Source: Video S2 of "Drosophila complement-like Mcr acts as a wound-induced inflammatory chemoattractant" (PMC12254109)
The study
The authors laser-wound the wing epithelium of living Drosophila pupae, 18 h after puparium formation, film macrophages (fly blood cells), and test the role of the epithelial protein Mcr, a septate junction component.

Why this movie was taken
To compare wounds made in epithelium depleted of Mcr or of two other septate junction proteins, Nrx-IV and cora. Four wings: control (upper left, labelled wt), Mcr knockdown (upper right), Nrx-IV knockdown (lower left), cora knockdown (lower right). RNAi is driven by engrailed-Gal4 in the posterior compartment only (light magenta, lower left of each panel); the anterior compartment (labelled wt in green) is not knocked down. Dark magenta dots are macrophage nuclei. Green shows the epithelium, probably E-cadherin-GFP (the caption does not name it). Confocal stacks of 25 planes, 2 µm apart, every 30 s; the clock runs from 00:00 to 25:00 (min:s), imaging starting within 1 min of wounding. Scale bar 50 µm.

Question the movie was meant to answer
How do macrophages behave around a wound in each of the four conditions, and do the conditions differ?

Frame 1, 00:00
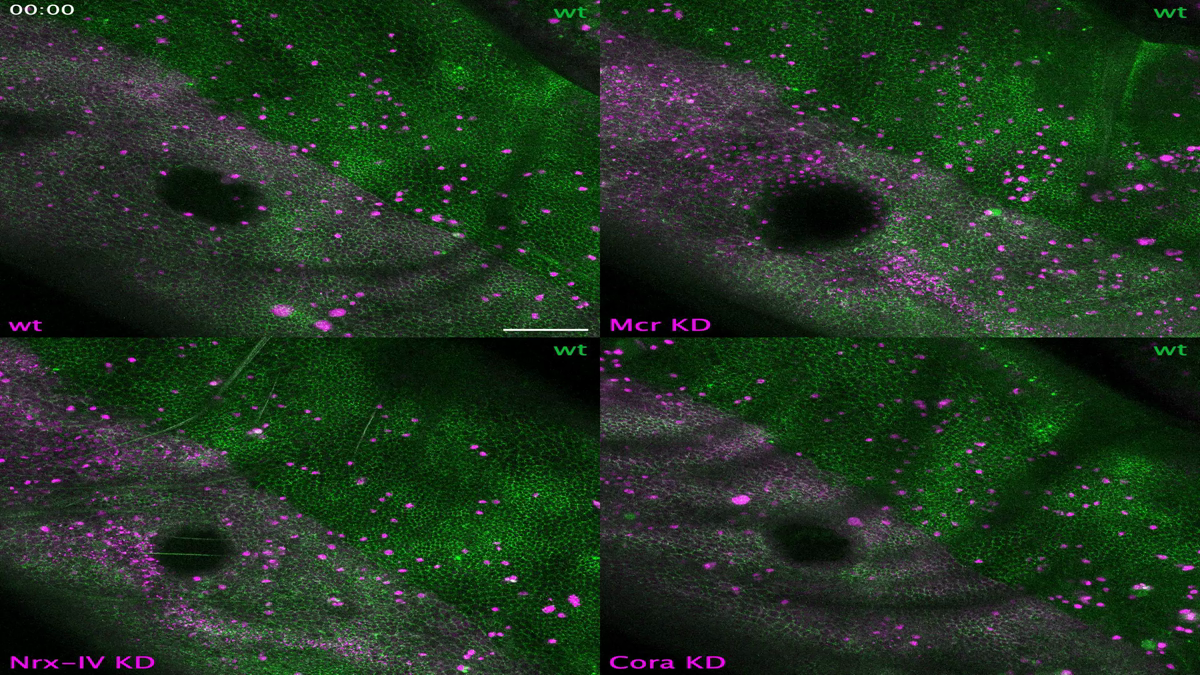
The pupal wing at this stage is a thin bag of two epithelial sheets enclosing hemolymph, in which macrophages wander. Epithelial cells are joined by adherens junctions, which give the honeycomb of outlines (probably E-cadherin), and more basally by septate junctions, which limit leakage between cells. Mcr, a complement-like member of the thioester protein family, is needed to build those septate junctions, as are Nrx-IV and Cora. In fly wounds generally, hydrogen peroxide primes macrophages to respond, while a separate, unidentified attractant guides them in to clear debris (PMC7902905); modelling places its source in the wound-edge epithelium (PMC4985561). If Mcr loss alters that response, matching defects after Nrx-IV or Cora loss would point to the junction; a defect unique to Mcr would suggest a separate role.

Each wing has just been wounded in its posterior compartment: the junctional network is missing from a roughly round patch (the panels are stretched sideways, making it look oval) but intact around it, even in the knockdowns. The Mcr-depleted gap is largest, about 75 µm across against 60 in the control and 50 in the other two, so wound size must be weighed. Macrophages are mostly dispersed across both compartments, with about half a dozen at the control margin, probably there by chance. A regular row of small dots lines the anterior-facing edge of the Mcr gap, and fine puncta lie near the Mcr and Nrx-IV wounds; both look smaller than macrophage nuclei, so they are probably marked epithelial cells or debris and not early recruitment.

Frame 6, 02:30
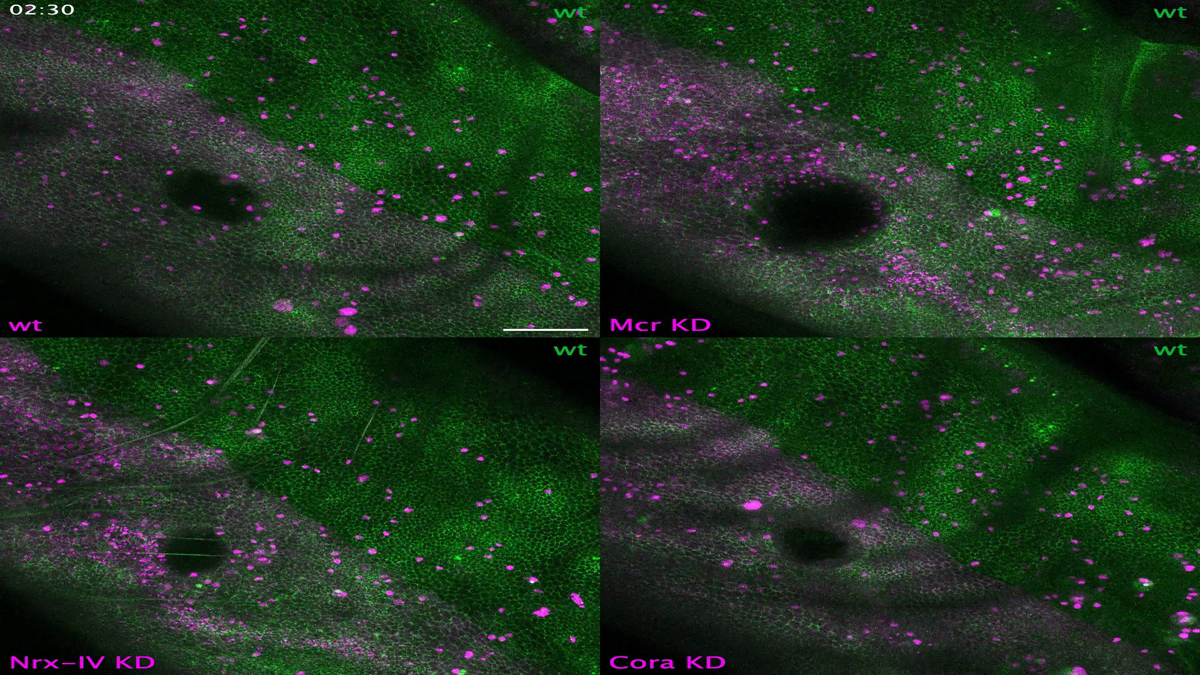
The epithelium is already pulling its wounds in, and around the Nrx-IV-depleted wound macrophages are already on the move. The gap has lost about a fifth of its area in the control and a third in the Nrx-IV and Cora wings, while the larger Mcr wound has not changed. In other fly epithelia, cells at a wound edge build a contractile actomyosin cable within minutes, so this is probably early contraction of the margin. A small shift in focus could add to it, and the different starting sizes make rates hard to compare.

Beside the Nrx-IV wound, nearly all the nuclei that move shift toward the gap, at about 2 µm per minute, several times faster than the sheet beneath them, so they are crawling and not just being carried. The cluster was there at the start, but its inward movement is probably the beginning of chemotaxis. In the Cora wing the few nearby nuclei also shift inward, but the sheet moves there too, so active migration is less certain; the control shows only a weak inward trend. Macrophages near the Mcr wound have no consistent direction. The large bodies drifting near the control wing's posterior edge are 10 to 12 µm across, too big for single macrophage nuclei, and may be clumps or other cells carried in hemolymph.

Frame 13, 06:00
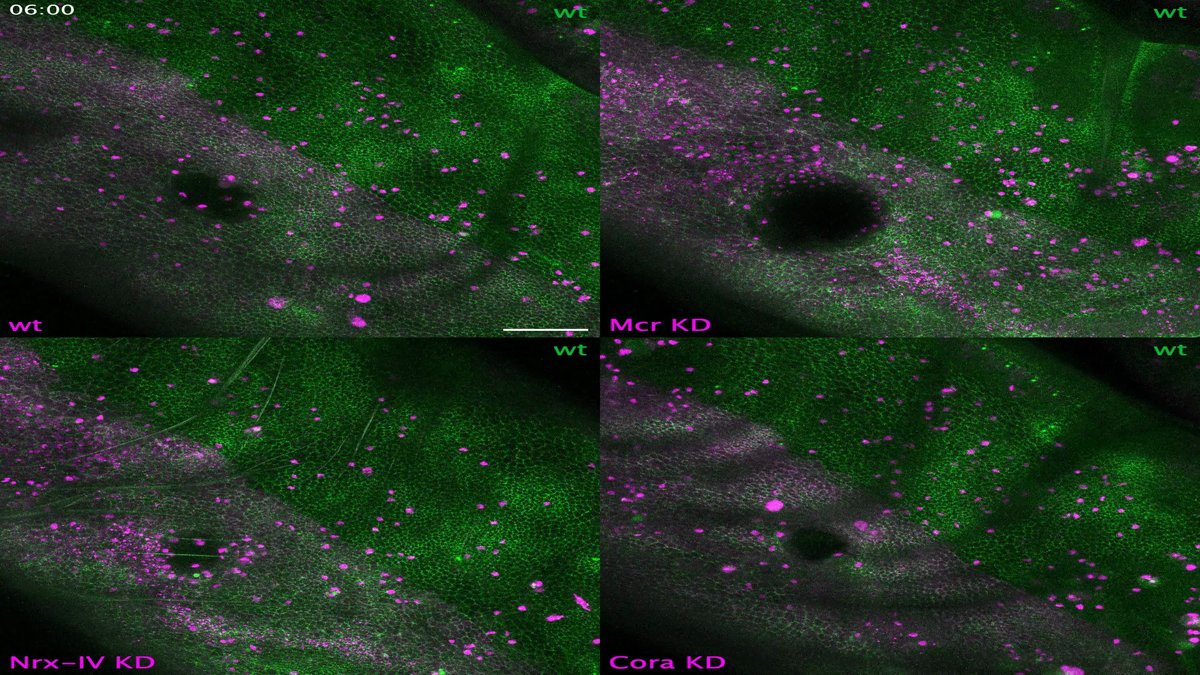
Macrophages are starting to reach damaged tissue, most clearly in the Nrx-IV-depleted wing. Several nuclei there now sit on the wound margin or just inside the gap, having crawled in at nearly 3 µm per minute from the cluster that was already turning toward the wound at 02:30. The closest cells probably responded first, having the shortest distance to climb an attractant gradient. A few nuclei also lie along the control margin, but too few to separate recruitment from wandering.

The Mcr-depleted wound remains empty and unchanged in size, with macrophages still scattered in the neighbouring tissue. The Cora gap, by contrast, has lost about half its starting area, and its first macrophage has flattened against the margin, arriving at about 04:30, while a few others have come within a cell or two of the edge. Epithelial closure therefore does not depend on macrophages filling the wound, because Cora closes while still nearly empty. The Nrx-IV response also suggests that depleting a septate junction protein need not prevent early recruitment, although that wing began with more macrophages close by.

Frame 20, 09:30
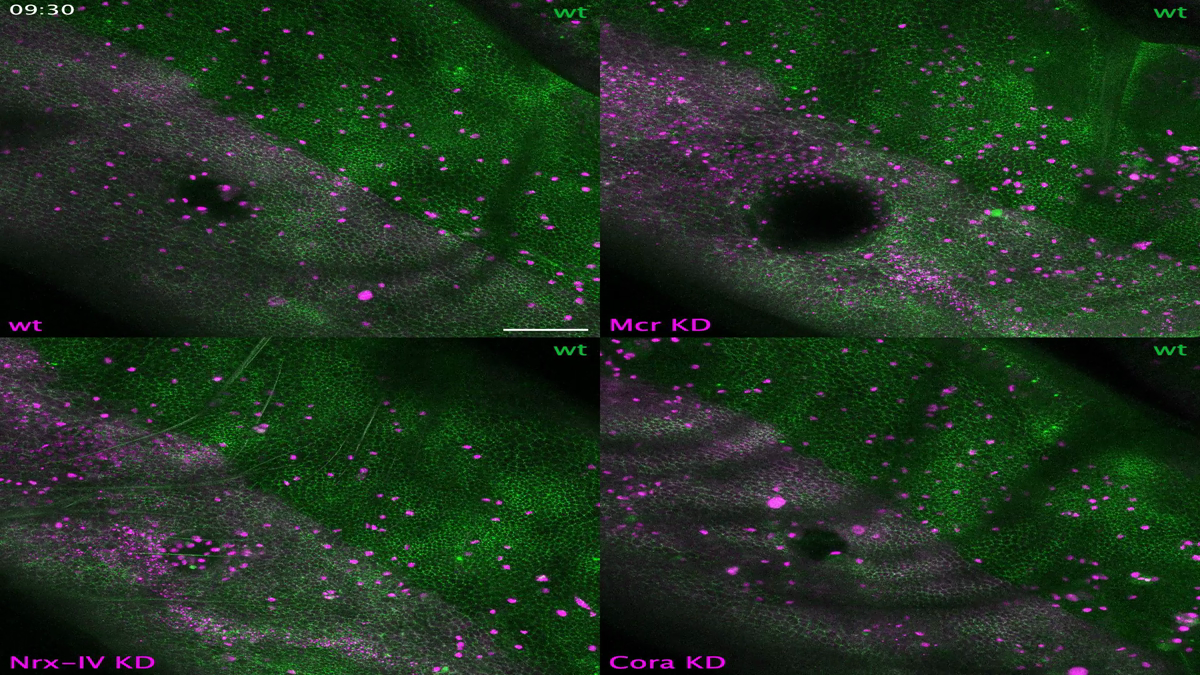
Macrophages are now gathering at the control wound as well as the Nrx-IV-depleted one. In the control, the nuclei nearest the wound have moved inward together, at about 2 µm per minute since 06:00, and more now sit on the margin, so recruitment is more likely than chance wandering. In the Nrx-IV wing, nuclei that ringed the wound have moved progressively inward and occupy much of the gap. The macrophages were probably crawling up a gradient of damage signals and are now in position to engulf debris, although engulfment itself is not resolved here.

The Mcr-depleted wound still has an empty centre and has not closed at all. The row of small dots inside its anterior-facing edge has stayed fixed since the first frame, unlike the wandering macrophages, so those dots are probably epithelial nuclei or wound remnants. Only a few mobile macrophages lie within about 25 µm of the margin, so a thin local supply could contribute, and the larger wound remains a confounder. The Cora gap has shrunk to about a third of its area with a single nucleus flattened on its margin, but several more now stand just outside. The delay still cannot be called specific to Mcr.

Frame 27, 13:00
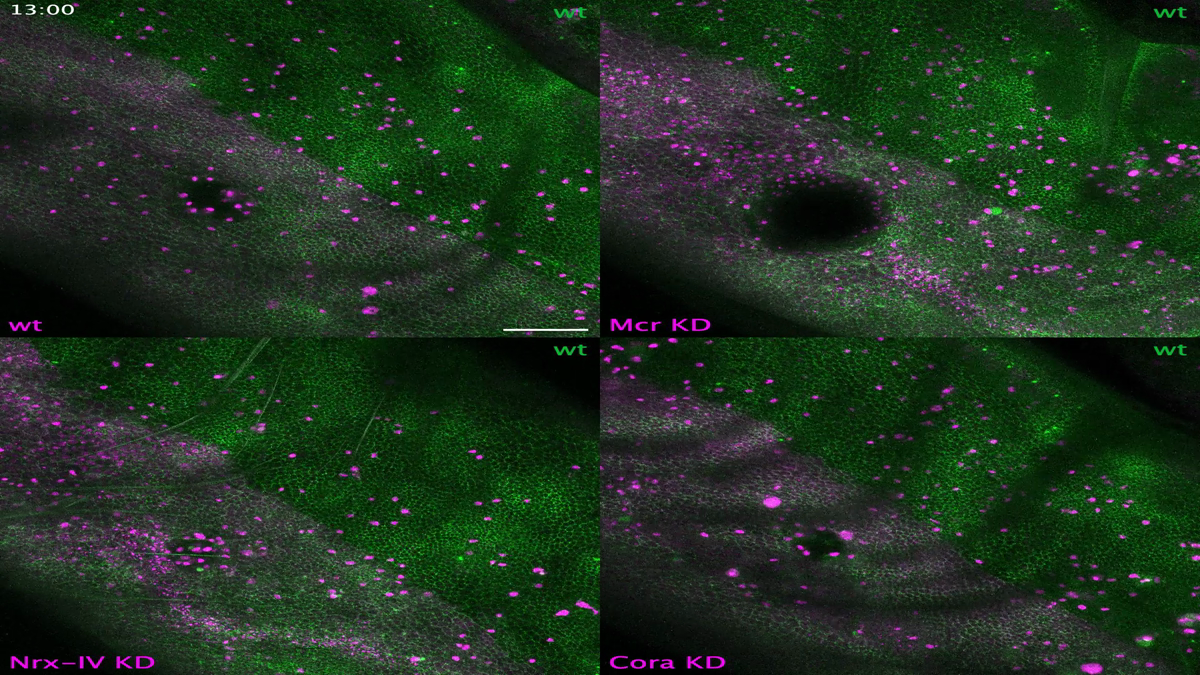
The Cora-depleted wound is now recruiting macrophages, separating it from the Mcr-depleted one. At 09:30 it had one nucleus on its margin; several have since closed in from opposite sides and line the shrinking gap. A large marked body, about 9 µm across, has lain beside this wound from the first frame and has moved some 10 µm toward it since 09:30, reaching the edge. Its pace, 2 to 3 µm per minute, is that of a crawling macrophage. The late start fits the very few macrophages within 25 µm of the wound at the beginning, so losing Cora does not block attraction.

In the control, macrophages hold a loose ring on the margin. In the Nrx-IV wing they stay within a gap that has narrowed around them, so recruited cells are being retained while the epithelium closes.

The Mcr-depleted wound is as wide as at the start and its centre empty. The fixed dots on its anterior-facing edge still have not moved, and the few mobile macrophages around it show no net approach. The Cora wing began with no more macrophages close by, yet recruits them, so a thin supply alone is a poor explanation. This now favours a role for Mcr beyond septate junctions, perhaps in making or presenting an attractive signal. Still, this is one wing per condition, and the larger wound could itself leave the centre empty for longer.

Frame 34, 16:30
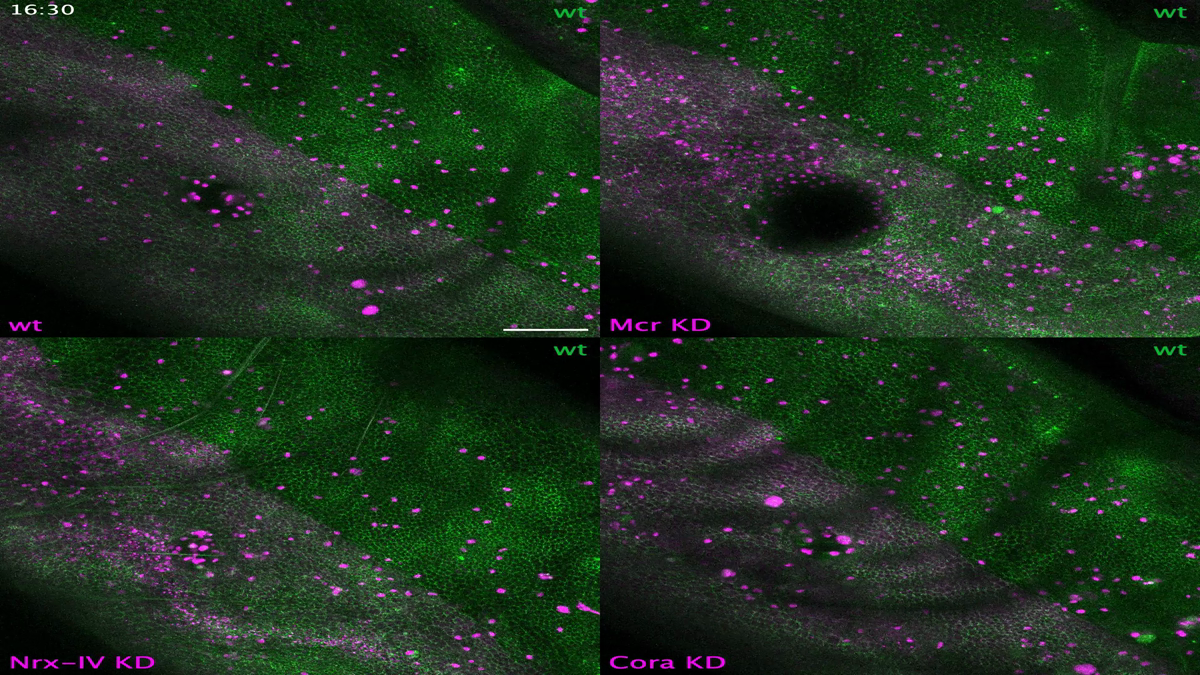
Macrophages are consolidating at the control, Nrx-IV and Cora wounds, while the Mcr-depleted wound remains without them. In the control, the loose ring seen at 13:00 has tightened: nuclei have moved about 3 µm closer to the centre and bunched on opposite sides of a middle that is still open. In the Nrx-IV wing, the nuclei have packed into a tighter rosette as the opening shrinks. The small Cora wound is now largely occupied, so its late start was a delay and not a failure, and the large body has moved from the margin into the gap. Recruited cells are probably held by debris and lingering damage signals while the closing epithelium crowds them together. Distant macrophages stay dispersed, suggesting that the attractant still acts locally; in this tissue it is inferred to spread slowly, at about 200 µm² per minute (PMC4985561).

The Mcr wound has not narrowed and its centre is still empty. Mobile macrophages in that wing wander, with no net movement toward the gap, so they are motile but apparently undirected. In normal pupal wings, wounds both smaller and larger than this one (55 and 110 µm) show directed recruitment (PMC4985561), so size alone is an unlikely cause. The contrast with Nrx-IV and Cora still favours an Mcr-specific role.

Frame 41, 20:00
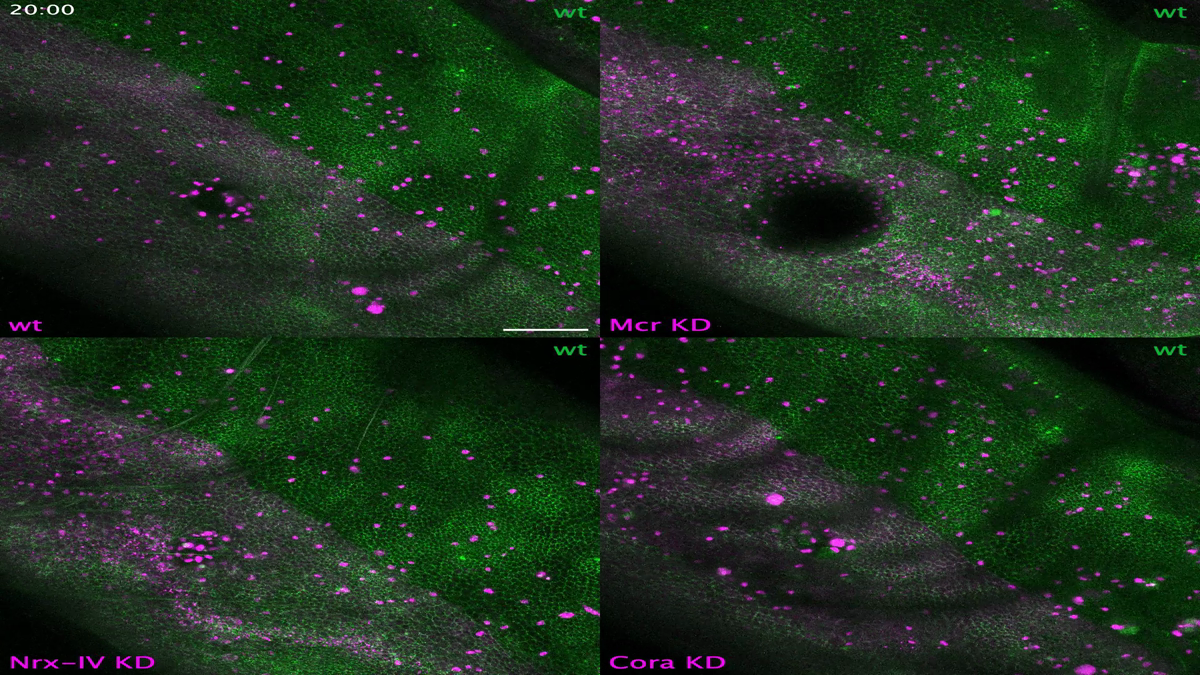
Recruitment has largely levelled off: the control, Nrx-IV and Cora wounds keep the macrophages they have and gain few more. In the control, nuclei remain around the margin with an open centre, and the inward movement seen up to 16:30 has stopped; these cells probably shuffle along the edge while held by debris and local signals. In the Nrx-IV wing they remain a compact rosette in a small gap. In the Cora wing they have drawn together beside the large marked body, which now lies within the nearly closed wound. That body was already about this large when it lay outside the wound, so it did not form by macrophages piling up or feeding here. Its steady approach suggests a large motile cell, perhaps a macrophage already loaded with corpses or a fused clump.

The Mcr-depleted wound stays empty and no narrower, and the fixed dots on its anterior-facing edge are still in place. By now even the late Cora response has caught up, so a brief delay is a less likely explanation. Failed attraction specific to Mcr loss fits best, but the larger, non-closing wound could still contribute.

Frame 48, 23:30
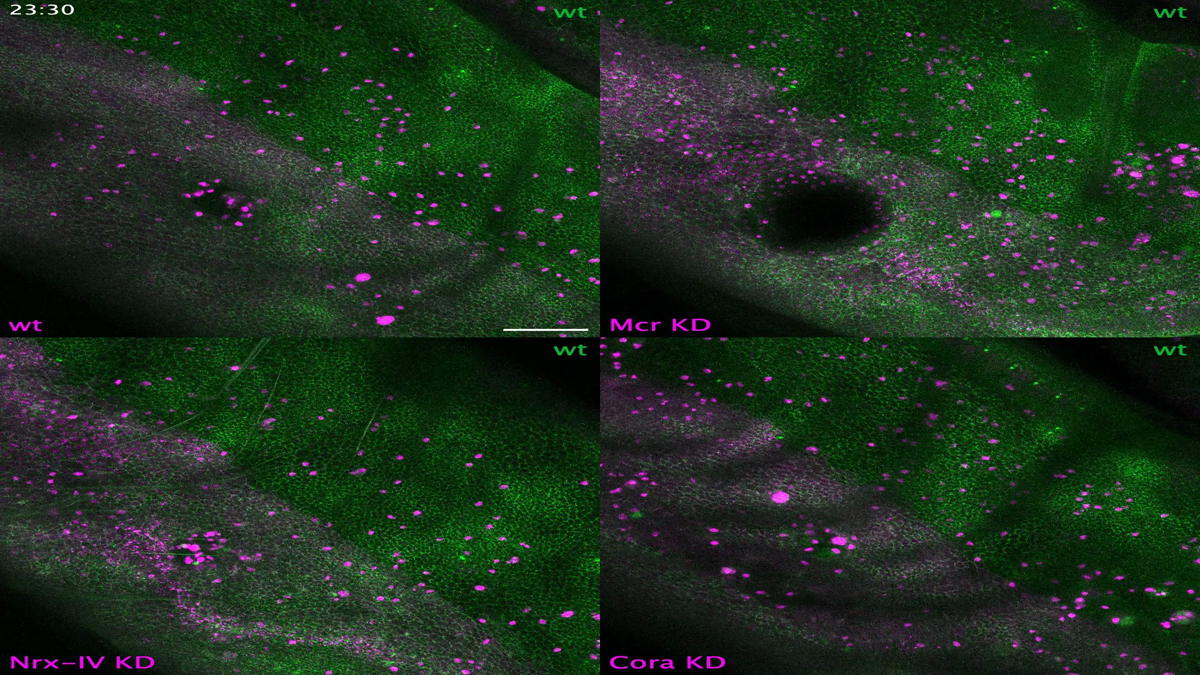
The responses have settled into a holding state, with wounds that recruited macrophages keeping them and the Mcr-depleted wound still attracting none into its gap. In the control, the nuclei remain at the margin in two loose groups while the opening between them looks smaller and less distinct, probably because the epithelium is still closing. In the Nrx-IV wing they stay packed in the small remaining gap. In the Cora wing, single nuclei still surround the large marked body, which has stopped advancing, so the wound holds several macrophages whatever that body is.

Macrophages away from the wounds make short moves in mixed directions, as expected if the attractant is local or fading. The control's two large bodies separate in opposite directions, by about 15 µm each, which argues against my earlier idea that hemolymph flow simply carries them.

The Mcr wound is still as wide as at the start. Failure after Mcr loss alone still favours a role beyond septate junctions, but one wing with a larger, non-closing wound cannot establish it.

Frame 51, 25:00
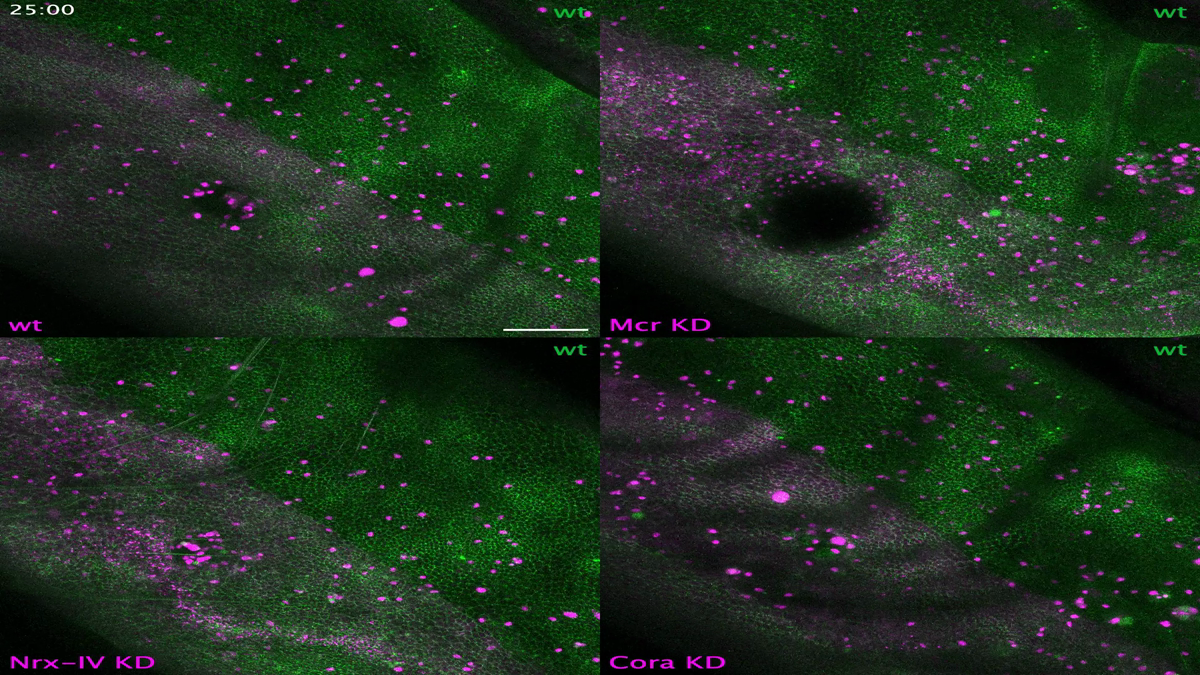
The system ends in the holding state reached by 23:30. Macrophages stay along the control wound margin, packed in the small Nrx-IV gap and gathered around the large marked body in the Cora wound, while the Mcr-depleted gap stays empty and wide open. Elsewhere, macrophages make only short moves, with no new wave heading for any wound.

The movie's answer is that macrophages reach wounds in control, Nrx-IV- and Cora-depleted epithelium, with different delays, but do not enter the Mcr-depleted one within 25 minutes. Septate junction disruption alone therefore seems insufficient to explain the failure, and Mcr probably helps the epithelium produce or display an attractant. In normal pupal wings the attractant signal grows with wound circumference (PMC4985561), so a larger wound should attract more strongly, making this emptiness more striking. Severe damage might still remove the surface cells crawl on, and in normal wings the extra-large wounds (130 µm) that later fail to close also attract macrophages poorly (PMC4985561), so a failing wound edge could underlie both defects here. Replicates with matched wounds are needed.

The control's two large bodies still move differently, one toward the anterior compartment and the other roughly at right angles to it, so simple shared flow remains unlikely.

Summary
The pupal wing epithelium encloses hemolymph in which macrophages wander. Wounded epithelium normally draws them in, probably with diffusible damage signals, while the surrounding cells close the gap. At 00:00 each posterior compartment has a fresh gap, with about half a dozen macrophages on the control margin and few or none on the others. By 02:30 the control, Nrx-IV and Cora gaps are narrowing, and macrophages beside the Nrx-IV wound are already moving inward at about 2 µm per minute; by 06:00 several have reached it, and the Cora wound has its first. By 09:30 the control wound is gathering cells, and by 13:00 they form a loose ring on its margin, while the Cora wound is only then acquiring several. By 20:00 all three hold macrophages and gain few more: spread around the margin in the control, in a compact rosette in Nrx-IV, and beside a large marked body in Cora that had moved in from outside. They remain there at 25:00, probably held by debris and local signals. The Mcr-depleted gap, the largest from the start, does not narrow and its centre stays empty throughout.

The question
Macrophages gather at control, Nrx-IV- and Cora-depleted wounds but do not enter the Mcr-depleted one within 25 minutes. The frames at 13:00, 20:00 and 25:00 show this best; at 06:00 the Cora wound is also nearly empty, so the Mcr failure is not yet distinctive. Macrophages in the Mcr wing still move, but those near the wound show no net approach. The movie answers how the four wings differ clearly, but why only partly. It supports a role for Mcr in recruitment beyond its septate junction function. There is one wing per condition, knockdown strength is not shown, and the Mcr wound is larger (about 75 µm across against 60 in the control and 50 in the others). Size alone is an unlikely cause: in normal pupal wings, 55 and 110 µm wounds both show directed recruitment (PMC4985561), and in a second pair of wings from the same study, with wounds of about 90 µm in each, macrophages again fill the control wound and not the Mcr-depleted one. The regular dots on the Mcr margin stay fixed for the whole movie, so they are not recruited macrophages.

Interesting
The Mcr-depleted wound does not narrow at all, while the control falls to about a third of its area and the other two nearly close. The second, size-matched pair shows the same contrast, so larger size is not a sufficient explanation. Closure and recruitment may both need a working wound edge: in normal wings, extra-large wounds that fail to close also attract macrophages poorly (PMC4985561). The difference is clear but its cause is not; a myosin reporter at matched wounds would test it.

Arrival order (Nrx-IV, control, Cora) follows how many macrophages began nearby. Distance may set timing more than genotype does, but it cannot explain Mcr, since the Cora wing began with equally few close to its wound. I am moderately confident; relating arrival to starting distance across many wings would test this.

Patches of fine puncta lie in the posterior epithelium near the Mcr and Nrx-IV wounds, with fewer near the control wound. They could be epithelial nuclei at another depth or dying cells. In fly embryos, excess apoptosis can impair macrophage responses to wounds (PMC7428013), but Nrx-IV recruitment argues against that as a full explanation. My confidence is low; caspase staining with an epithelial nuclear marker would identify them.

